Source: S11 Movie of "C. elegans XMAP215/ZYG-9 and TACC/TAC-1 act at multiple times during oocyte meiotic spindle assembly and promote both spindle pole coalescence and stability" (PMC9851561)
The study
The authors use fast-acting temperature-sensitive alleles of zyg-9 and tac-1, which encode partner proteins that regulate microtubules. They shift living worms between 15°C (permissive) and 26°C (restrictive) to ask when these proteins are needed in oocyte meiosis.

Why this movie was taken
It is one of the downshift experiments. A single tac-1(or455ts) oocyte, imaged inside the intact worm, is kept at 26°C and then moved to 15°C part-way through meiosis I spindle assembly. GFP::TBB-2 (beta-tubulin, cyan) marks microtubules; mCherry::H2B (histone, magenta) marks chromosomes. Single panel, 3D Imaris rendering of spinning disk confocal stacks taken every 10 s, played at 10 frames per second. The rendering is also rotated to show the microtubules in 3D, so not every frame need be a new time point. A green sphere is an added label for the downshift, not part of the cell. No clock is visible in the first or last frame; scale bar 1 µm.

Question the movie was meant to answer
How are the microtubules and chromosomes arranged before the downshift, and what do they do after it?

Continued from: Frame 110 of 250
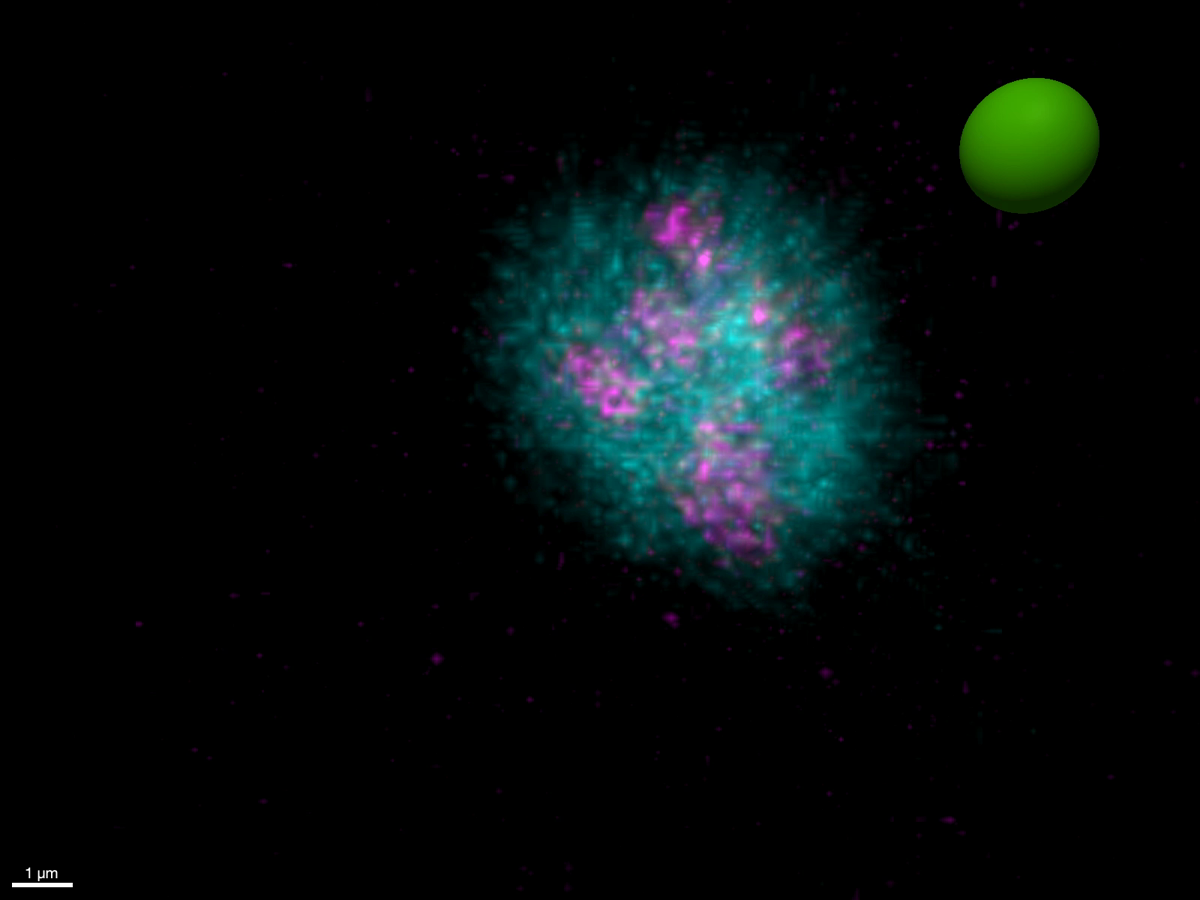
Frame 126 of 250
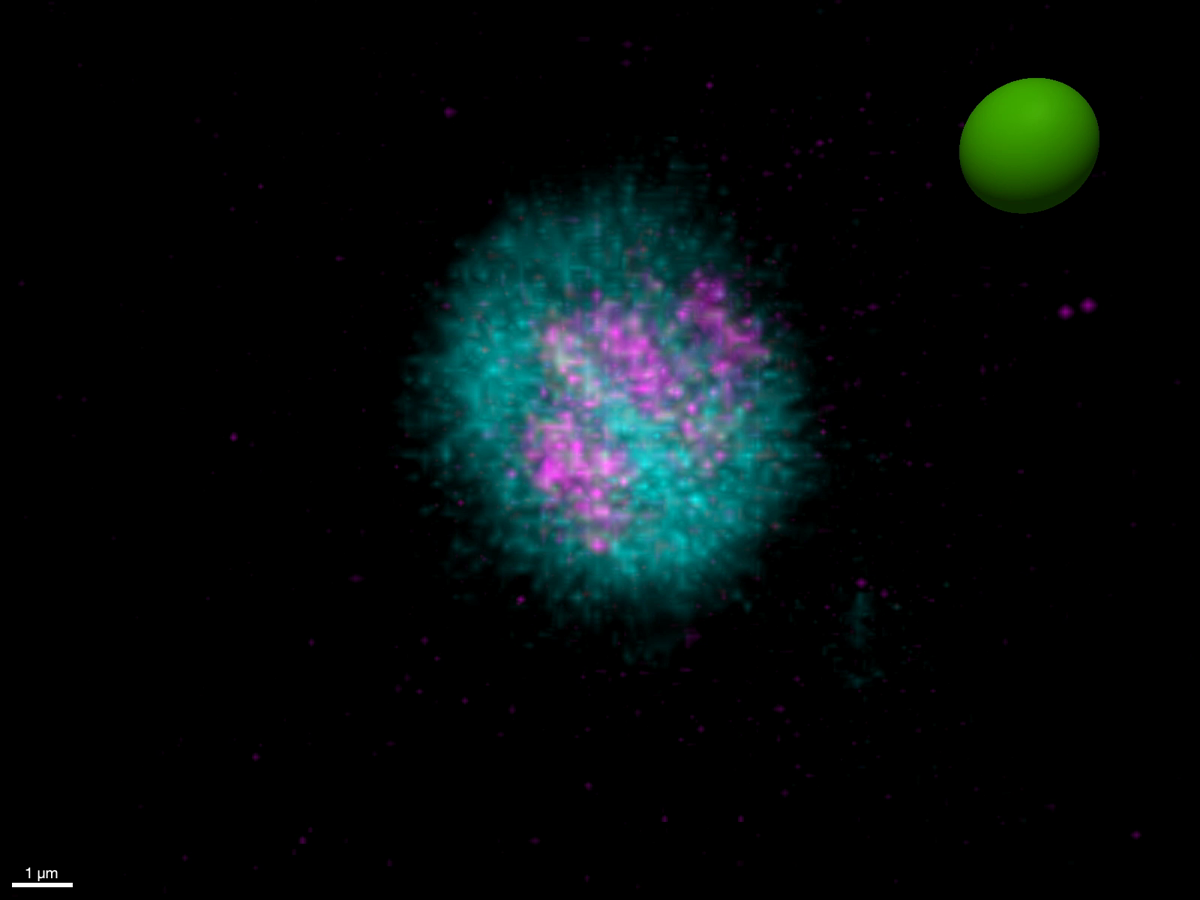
The oocyte now holds its bivalents somewhat more centrally within the rounded microtubule mass, but it still has no two focused poles. Most of the chromosome movement looks collective. The top, flank and lower H2B masses of my last note, and the denser patch of tubulin, all swing the same way by roughly 40°, probably because the spindle or oocyte turns. Beyond this, the group tightens modestly, from about 6 to 5 µm end to end, while tubulin stays about 7–8 µm across. This leaves a wider chromosome-poor rim.

Part-way through, the H2B masses form an oblique band with tubulin on both sides, then separate into a bent upper group and a compact lower one with tubulin between them. Two broad, opposed microtubule regions may be an early sign of an axis, but the brighter side varies and neither narrows to a pole. Restored TAC-1 is probably acting on a loose network that has yet to align the bivalents, although the inward shift could partly be a change in tilt.

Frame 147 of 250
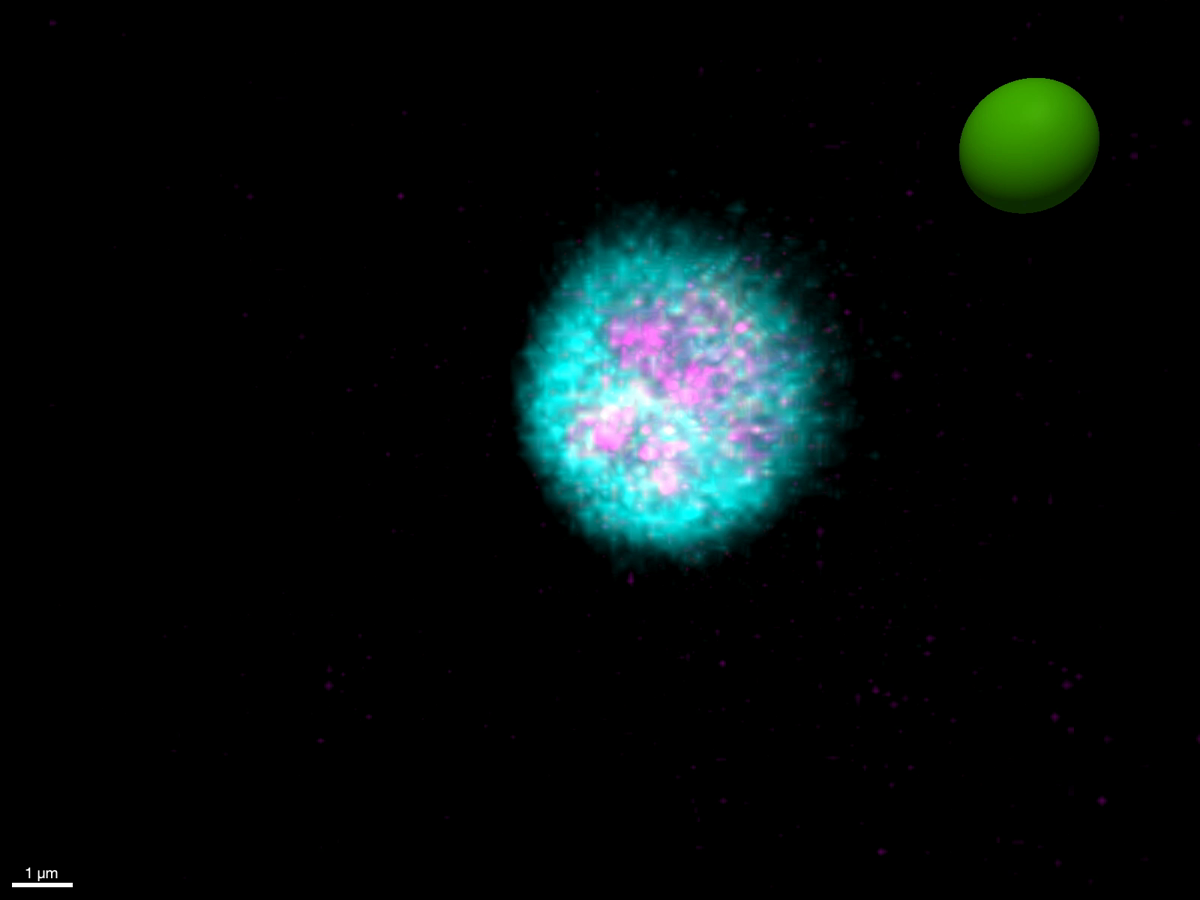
The oocyte is drawing its loose microtubule network into a smaller, denser ball, with no two poles visible from this angle. Size changes little at first; then, mostly in the last third of the interval and in uneven steps, the tubulin mass shrinks from about 7 by 7.5 µm to about 5.5 by 6 µm. Tubulin brightens per area by about two thirds, but H2B brightens too, by roughly a third, so part of this is probably better focus or depth. Total tubulin signal rises only slightly, and about in step with H2B. That fits existing microtubules packed into less volume, probably through crosslinking motors, better than much new growth.

The bivalents move inward with the network and keep much of their layout: a slanted upper group, a lower pair and one on the flank. Tubulin is densest between the two groups and in a curved rim along one side, which weakens my suggestion of two opposed regions. The small tubulin patch outside has no chromosomes and does not persist, so it is not a pole.

A bipolar spindle seen end-on would also look like a round ball with the bivalents spread across its middle. In this study a control oocyte kept at 26°C passes through such a ball, about 5–6 µm across. Poles could thus be hidden along the viewing depth, and alignment cannot be judged here. Restored TAC-1 may be helping to compact the network.

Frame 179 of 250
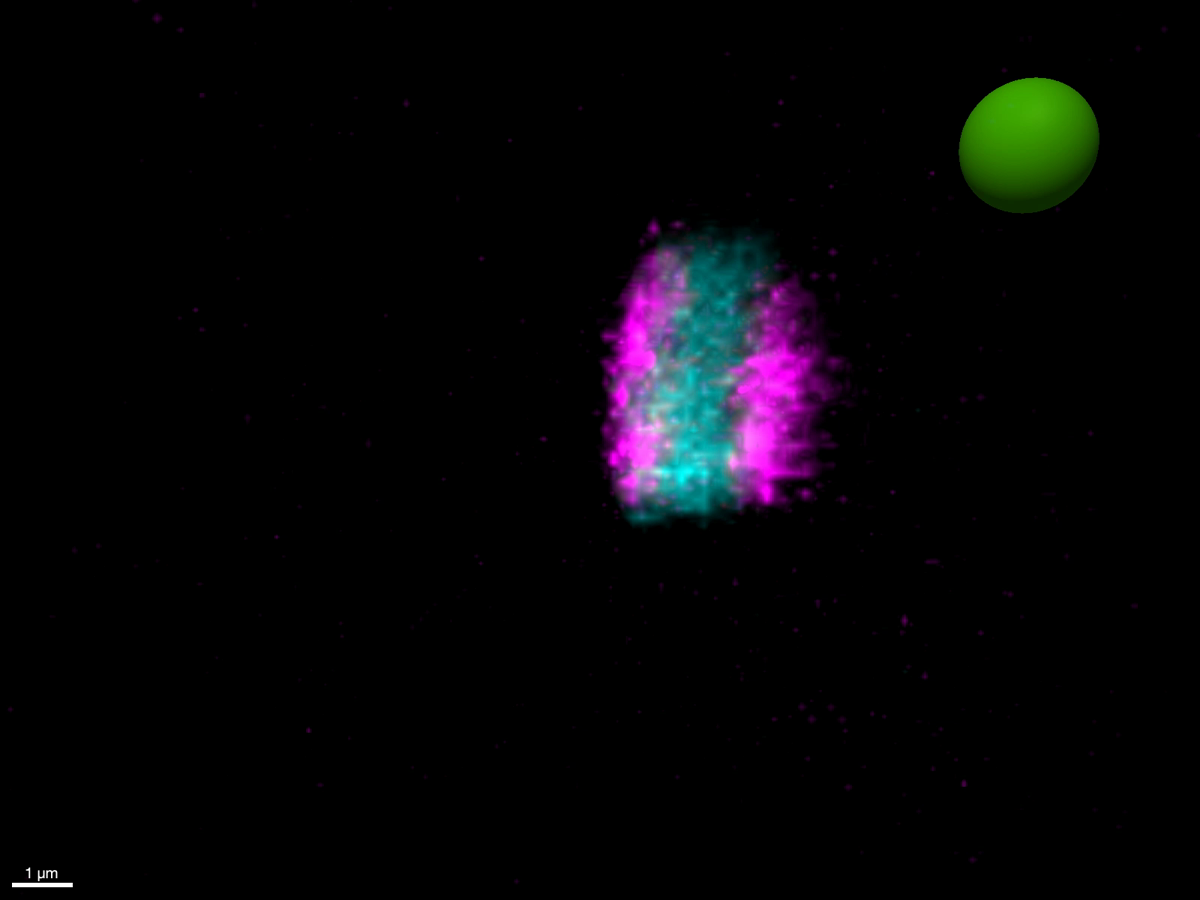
The oocyte's spindle turns, and it proves to have two sides: two sets of chromosomes with microtubules between them, an anaphase I-like arrangement. The round ball narrows along one axis from about 5.5 to under 3 µm within roughly 3 min, if frames are consecutive stacks, while its height changes little and the H2B masses sort smoothly into two bands. The rendering is not being rotated here, since the added label stays fixed, so the spindle itself is reorienting, alone or with the oocyte. In the ball the two sets were probably superimposed end-on. Normal oocyte spindles rotate until perpendicular to the cortex and shrink dramatically as anaphase begins (PMC4481507), and a control oocyte in this study makes the same change from ball to two bands.

Faint tubulin on the outer faces of the bands disappears during the turn, so what remains lies between the sets. This fits known pole disassembly in anaphase, although focused poles were never resolved here. The bands, one about 4 µm long and the other nearer 3 µm, stay about 1.7 µm apart at first and then move to about 2.1 µm. That late movement follows the turn and is probably true segregation. Tubulin meanwhile dims while H2B holds steady, so microtubules are probably being lost.

Restored TAC-1 has probably helped this disordered assembly become bipolar, but equal segregation is not established.

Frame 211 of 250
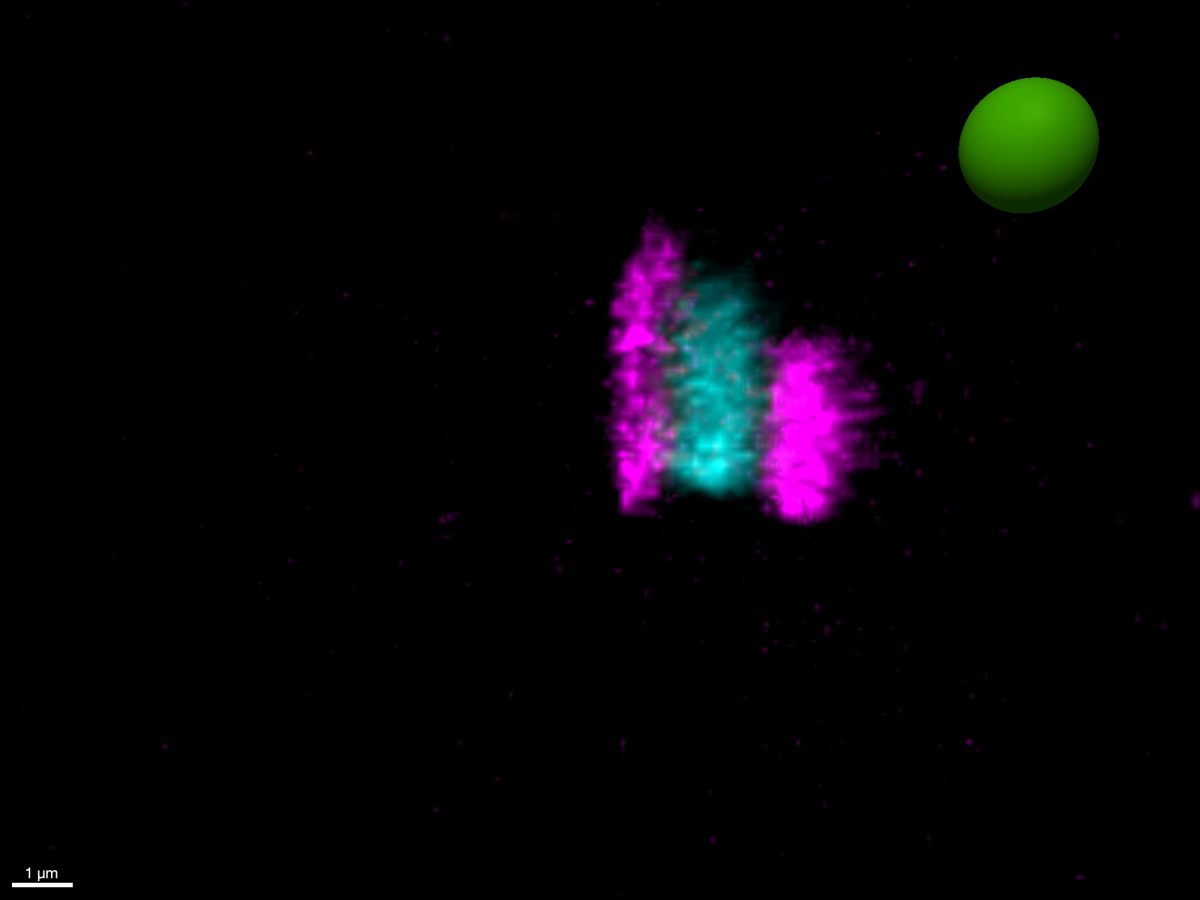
The oocyte is moving further into anaphase I, with its remaining microtubules confined between two chromosome sets. The H2B bands separate slowly and unevenly, from about 2.1 to 2.6 µm centre to centre, while tubulin withdraws from its overlap with one set. The tubulin block shortens along the bands from about 4.3 to 2.9 µm, and one H2B set shortens from about 3.2 to 2.6 µm while the other stays near 4 µm. Turning of the spindle would not easily shorten only some parts, so this strengthens the case for real segregation, although tilt may still affect the measured gap.

No tubulin poles are visible outside the chromosomes. In normal *C. elegans* oocytes, spindle poles are dispensable for segregation and microtubules of the central spindle push the sets apart (PMC5684144), and that probably drives separation here. In that work about 2.5 µm marked the change from early to later anaphase. The shorter set may be compacting, but unequal chromosome division cannot be excluded because individual chromosomes are not resolved. After TAC-1 function was presumably restored at 15°C, the once-disordered assembly can evidently support two-way separation.

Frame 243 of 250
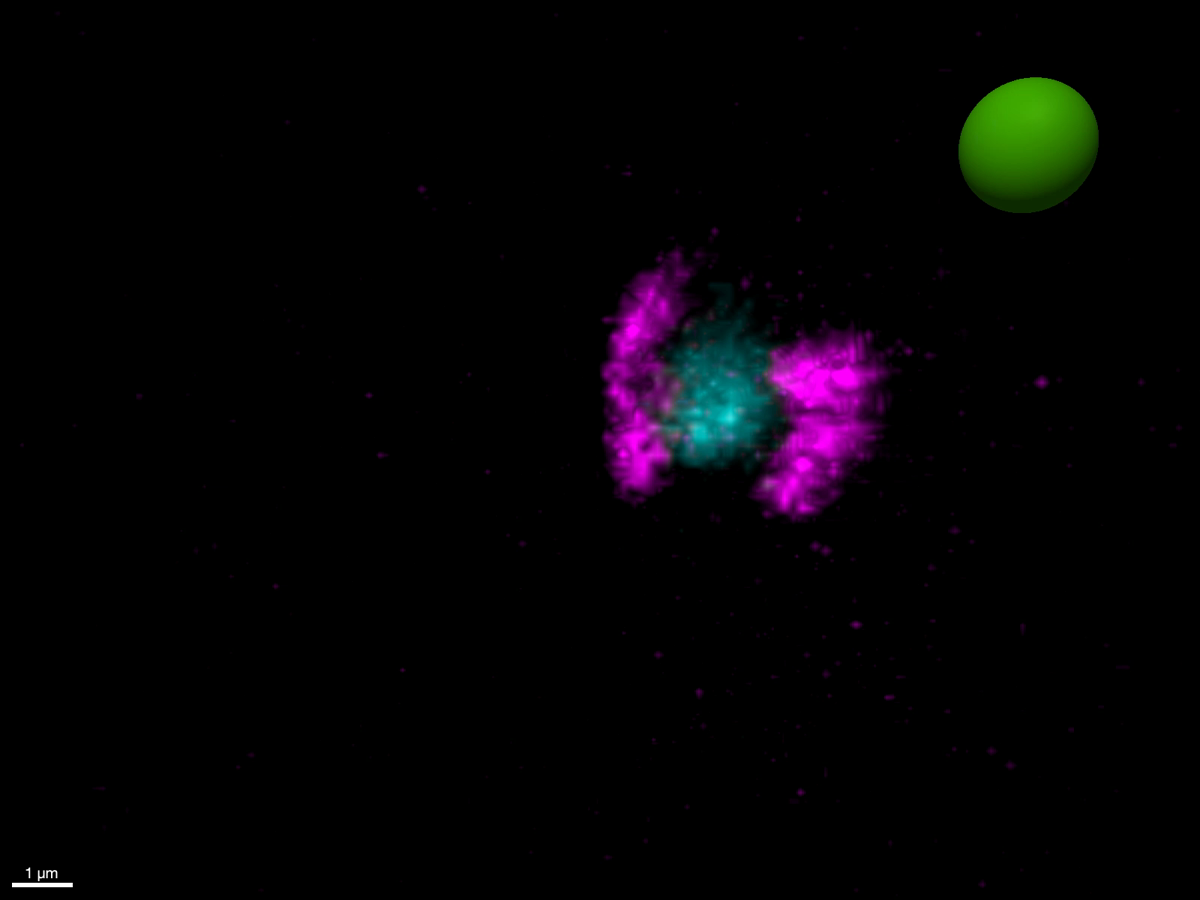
The oocyte keeps its two chromosome sets apart in a slow, anaphase-like state while the microtubules between them condense into a smaller bundle. Tubulin shortens from about 2.9 to 1.8 µm along the bands, keeps nearly the same width between them and dims, with one end thinning most. Its total signal about halves while H2B falls only slightly, so microtubules are probably being lost as well as gathered.

The sets move only from about 2.6 to 3.0 µm apart over roughly 5 min, if frames are consecutive stacks. The shorter set swings sideways along the longer one and then back, so it is probably rocking. Both sets end up curved around the tubulin ball, and the shorter one is bent into two lobes. Pushing by central microtubules could bow them outward, though chromosome shape or viewing angle could contribute.

The longer set has also shortened, to about 3.5 µm, which fits my compaction idea, but equal division remains unproven. After TAC-1 function was presumably restored, two-way separation persists, though no polar body is visible.

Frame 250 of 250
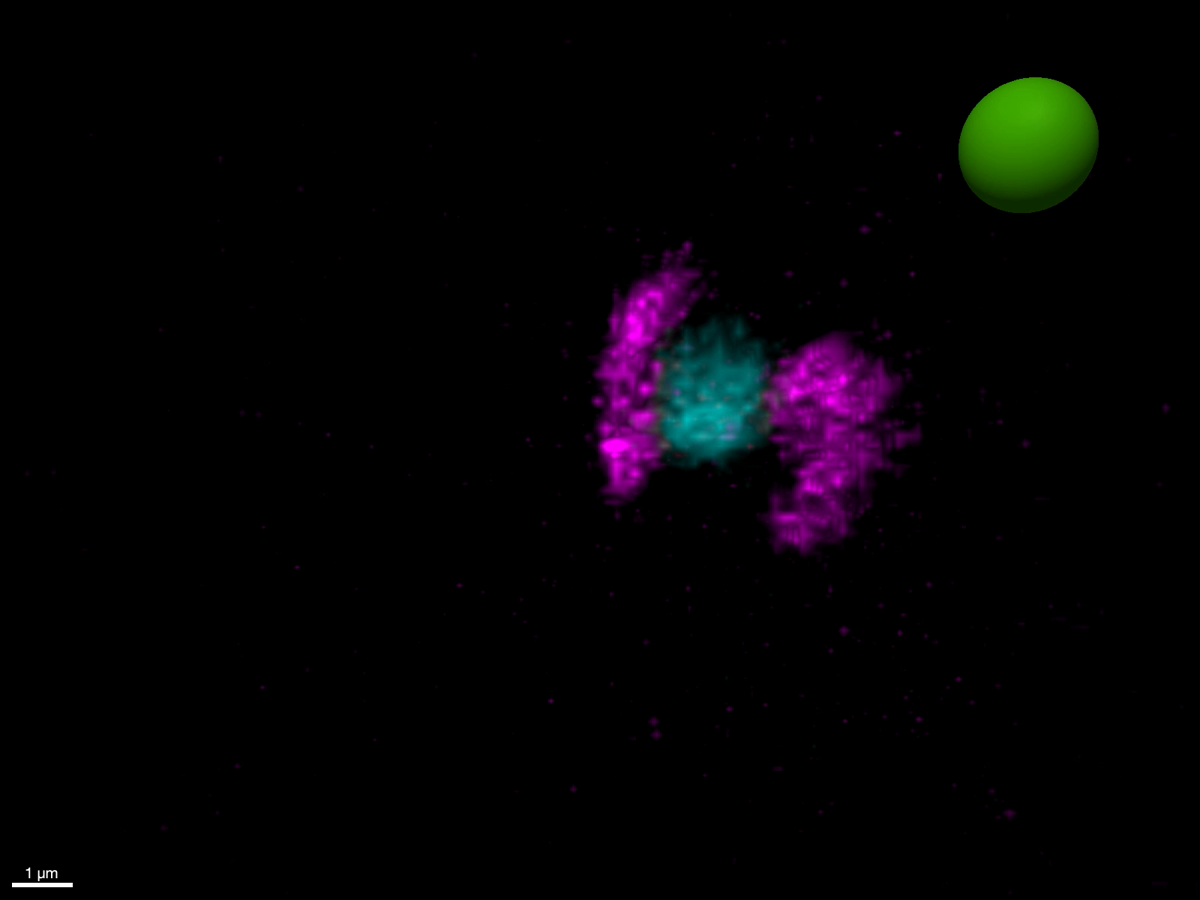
The oocyte ends the movie still in an anaphase I-like state, with two separated chromosome sets and a compact microtubule block between them. Over about a minute, if frames are consecutive stacks, the sets move little, from about 3.0 to 3.2 µm apart, which is near the limit of what can be measured here. The tubulin block loses its faint upper fringe and becomes squarer, probably as the last loose microtubules depolymerise or join the central array.

The shorter H2B set lengthens from about 2.8 to 3.1 µm while dimming, as its lower end extends. That weakens my compaction idea: its earlier shortness was probably partly tilt or a changing arrangement of chromosomes.

Overall, this oocyte passed from a poleless cage and unstable multipolar masses before the downshift to two-way chromosome separation after it. Restored TAC-1 function probably helped, but two-way separation alone is not proof, since 7 of 20 oocytes depleted of the partner ZYG-9 also separated chromosomes into two masses (PMC7328010). Equal segregation is not shown. Nor is polar body extrusion, which in normal oocytes begins at about 3.5 µm of separation (PMC5684144), so the movie may simply end too early.

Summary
*C. elegans* oocytes build spindles without centrosomes: microtubules form a cage around the bivalents, are bundled, and are normally gathered into two poles. TAC-1 and ZYG-9 keep cage bundles at the periphery, limit excess assembly and promote pole coalescence and stability (PMC7328010).

In frames 1–50, a turning view of one time point, this oocyte had a broken microtubule cage 8–10 µm across, with some tubulin probably running between scattered bivalents. The oocyte was then strongly deformed and its signal dimmed (frames 51–63), probably by ovulation. A compact mass formed by frame 72, with about four dense regions at frame 74 and three at frame 78.

The downshift label appears at frame 79. The dense masses then blended into a rounded network (frames 83–126), which tightened to about 5.5 by 6 µm by frame 147. The spindle then turned (frames 148–165), revealing two chromosome sets flanking central microtubules. They moved from about 1.7 to 3.2 µm apart by frame 250, about 28 min after the downshift if frames are consecutive 10 s stacks, while tubulin shrank to a small block between them.

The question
The movie answers most of this. Before the downshift, microtubules form a poleless cage (frames 1–50), then several dense masses (frames 72–78), with bivalents dispersed and no plate. Afterwards the masses disperse, the network compacts, and the spindle turns and separates two chromosome sets.

When bipolarity arose is hidden. No focused bipolar spindle or metaphase plate was seen, probably because the spindle axis lay along the viewing depth until it turned. A control oocyte at 26°C also passes from a round ball to two bands.

Restored TAC-1 probably helped. Two other downshifted tac-1 oocytes in this study also end with two chromosome sets. Cooling and chance are not excluded: 7 of 20 oocytes depleted of ZYG-9 still separated chromosomes into two masses (PMC7328010). Equal segregation is unproven.

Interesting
1. The dense masses dissolved within about two minutes of the downshift, before two chromosome sets appeared. The oocyte may rebuild from a loosened network and not merge existing masses. Confidence is moderate for the dispersal, low for its cause, since cooling also acts on microtubules. Test: image a pole marker such as ASPM-1 through downshifts in mutant and control oocytes.

2. The ball shrank (frames 126–147) and then turned (frames 148–165). Normal spindles also shrink and rotate as anaphase begins (PMC4481507), so the rescued spindle may have regained normal late behaviour. Confidence is moderate for the turn, since the added label stays fixed, and low for pole function. Test: mark the cortex and poles and follow the spindle axis in three dimensions.

3. Separation was slow: about 1.5 µm in 14 min, against about 3 µm in under 4 min in a control oocyte at 26°C. Another downshifted tac-1 oocyte gained about 1.6 µm in 5 min, so temperature may not explain all of it. Confidence is low, with single oocytes and uncorrected tilt. Test: compare rates in several control and tac-1 oocytes at 15°C, and count individually marked chromosomes through polar body extrusion.

